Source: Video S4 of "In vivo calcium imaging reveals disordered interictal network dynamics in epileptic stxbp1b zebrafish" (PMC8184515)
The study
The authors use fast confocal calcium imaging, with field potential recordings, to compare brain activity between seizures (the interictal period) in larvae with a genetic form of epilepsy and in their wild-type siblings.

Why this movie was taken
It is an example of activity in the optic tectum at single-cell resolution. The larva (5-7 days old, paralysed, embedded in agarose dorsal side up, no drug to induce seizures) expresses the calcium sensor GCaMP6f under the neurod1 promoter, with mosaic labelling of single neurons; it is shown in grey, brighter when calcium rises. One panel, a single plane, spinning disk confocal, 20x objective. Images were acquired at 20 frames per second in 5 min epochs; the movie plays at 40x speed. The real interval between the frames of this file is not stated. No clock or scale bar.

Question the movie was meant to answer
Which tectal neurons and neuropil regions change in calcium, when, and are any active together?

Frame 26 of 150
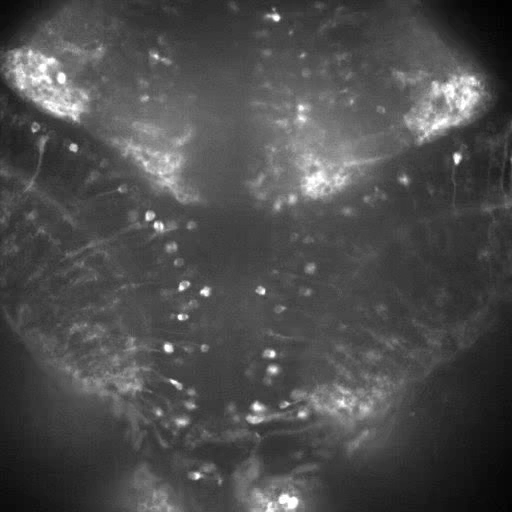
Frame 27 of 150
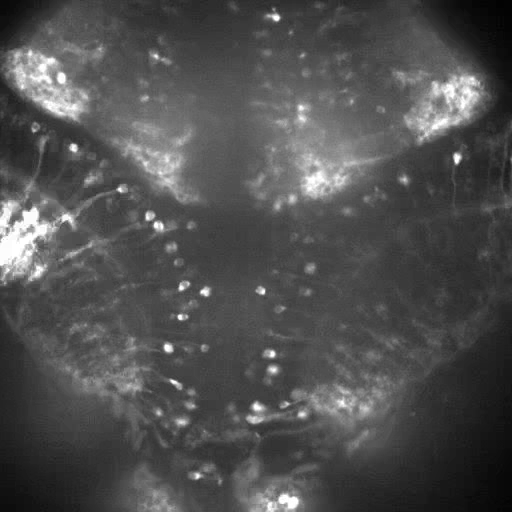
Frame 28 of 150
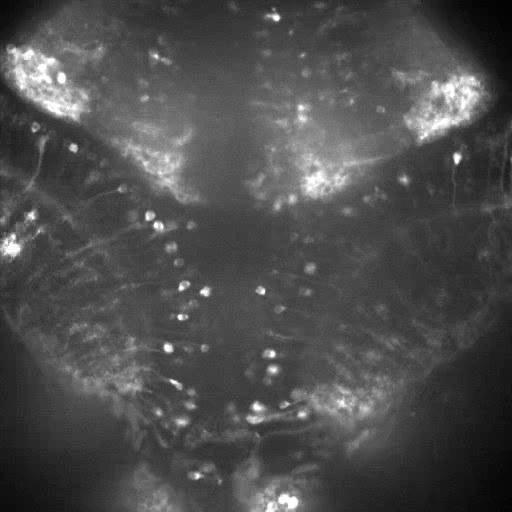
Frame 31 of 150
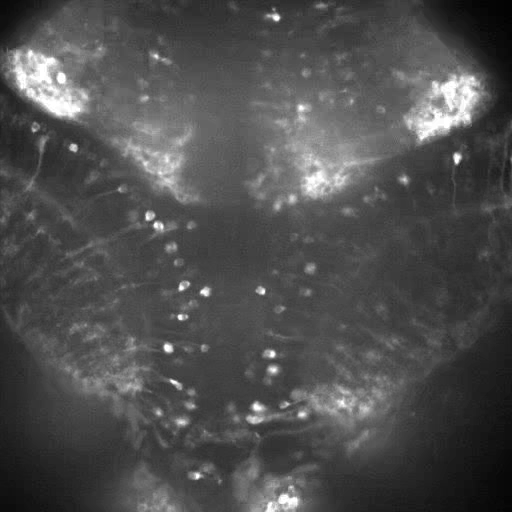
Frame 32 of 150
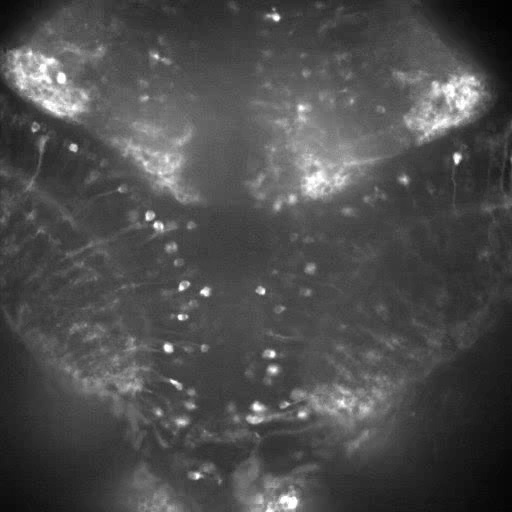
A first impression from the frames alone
A sharply bounded tectal neuropil patch ignites within one frame and recruits an identifiable rim neuron. Seen: GCaMP6f signal jumps in one frame step across a dense neurite patch. A dim caudal-rim soma and its process light up at the same time, and the process can be followed into the patch. A few faint neighbours and a parallel neurite brighten too. Bright somata beside them keep signal and outline, so focus is not the cause. By frame 28 most of the patch is dark. This is by far the strongest tectal event and the only one with clear somatic partners. The patch reaches the field edge, so its full extent is unknown. Inference: a local assembly fired by recurrent excitation or shared input, with inhibition perhaps setting the border. Spontaneous tectal assemblies are known in wild-type larvae, so the event does not indicate genotype. What deserves a second look is its size relative to the other bursts, because an unusually large local burst could be an interictal-like discharge.

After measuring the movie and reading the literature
Local brain flash is the paper's own ensemble
In one zebrafish larva with a genetic epilepsy, a patch of the visual midbrain and some nearby nerve cells flash together for a few seconds; the flash is real, and the source paper already plots it as the largest group event of its example mutant.

What cannot be settled comes first. The movie shows one instant about every 2 s, so whether patch, process or soma leads is untestable, and no LFP is available for this moment. One wild-type movie at this magnification is no distribution.

The burst itself is real. In frame 27 a dense neuropil patch in the caudolateral tectum brightens from 65.5 to 156.3 and falls to 81.8 and 70.0; its area goes 0, 7575, 1334, 361 px. The tissue moves at most 0.05 px and the opposite tectum stays flat. It is the largest tectal burst in the movie, and a lower bound, since the patch is cut by the field edge and saturates.

The cellular part needs care. With points chosen only from earlier frames, 12 of 32 on the left rise and 0 of 33 on the right. About 3 of the 12 look like somata, including the one the reader picked; the rest are mostly neurites. So more than one cell joins, but I do not see the roughly 19 neurons in the authors' raster. It is not the only burst with cellular partners: frame 117 recruits 7 of 33 on the right. The border is steep on two sides and gradual medially.

The event is already in the paper. Turned 180 degrees the movie matches, by eye, the mutant panel of Fig 7D, including patch and process, and mmc3 matches the wild-type panel. This makes the movie the mutant. The largest ensemble in Fig 7C, at about 50 s, lies on the same rim and fits frame 27. Of 4 separated ensembles, 3 meet a burst at one common offset (p 0.001 against random frames, but the burst list was made after the fact). Against this match, 4 of 7 bursts have no ensemble and the 119 s ensemble has no clear burst. The text reports expanded neuropil clusters and larger, more frequent ensembles in mutants.

The reader's hunch of an unusually large interictal local burst thus agrees with the authors' group result, but for this one event it is untested. Compact spontaneous assemblies occur in normal larvae, the authors allow such events in wild type, and sibling and mutant cascades overlap. A seizure is unlikely, because ictal epochs were excluded and one hemisphere was involved. Recurrent excitation and an inhibitory border are inference; the authors' gap junction blockers reduce 5x cascades but were not applied here. What remains is small: the frame 91 neuropil burst overlaps the same patch with only 2 of 32 loci rising.

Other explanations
Ordinary but large spontaneous assembly of the normal kind: for, compact assemblies occur in normal larvae, the authors say such events are possible in WT, and mmc3 has weaker bursts. Against: nothing of this size in 1 WT 20x movie. About 35% that this event lies within the sibling tail; overlaps with the best explanation, which does not require abnormality. 
Ictal onset: for, abrupt and strong. Against: 0 of 33 opposite loci, gone in about 6 s, ictal epochs excluded by LFP. About 2%. 
Sensory or retinal drive: for, retinal terminals lie here. Against: no stimulus described. Not tested. About 10%. 
Movement, focus or illumination: excluded. About 1%. 
Compression: explains blocky halos, not a burst decaying over three frames. About 1%.

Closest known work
PMC8184515 (source, opened): same movie and event, same conclusion. Left as new: only the per-burst description of neuropil against cells. 
PMC6424556, Liu and Baraban 2019 (opened at passages): nearest other paper; same line and 20x tectal method, local interictal ensembles in PTZ-treated larvae, rare in controls. Differs: drug model. 
PMC6021757 (review, opened at passages): compact spontaneous tectal assemblies in normal larvae. Differs: no epilepsy, somata. 
PMC6161857 (abstract opening in search only): assemblies without retinal input. Ponce-Alvarez et al. 2018, cited by the source, not opened.

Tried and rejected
Drift, focus, illumination: no change. Single-neuron reading: 12 of 32 pre-chosen loci rise, but only about 3 look like somata, so my first "many rim cells" was also too strong. "All 16 loci" in a check: circular, withdrawn. Second firing of the same cells near 119 s: only 1 of 32 loci at frame 62, not shown. The per-offset lines printed in a check do not use the offset and were ignored. WT comparison at low thresholds: whole-field flicker in mmc3 (frames 6, 37, 139), so only +20 is used. Onset order and LFP alignment: need the 20 Hz data and the LFP, not available. Sibling distribution of 20x burst areas: only 1 WT movie.

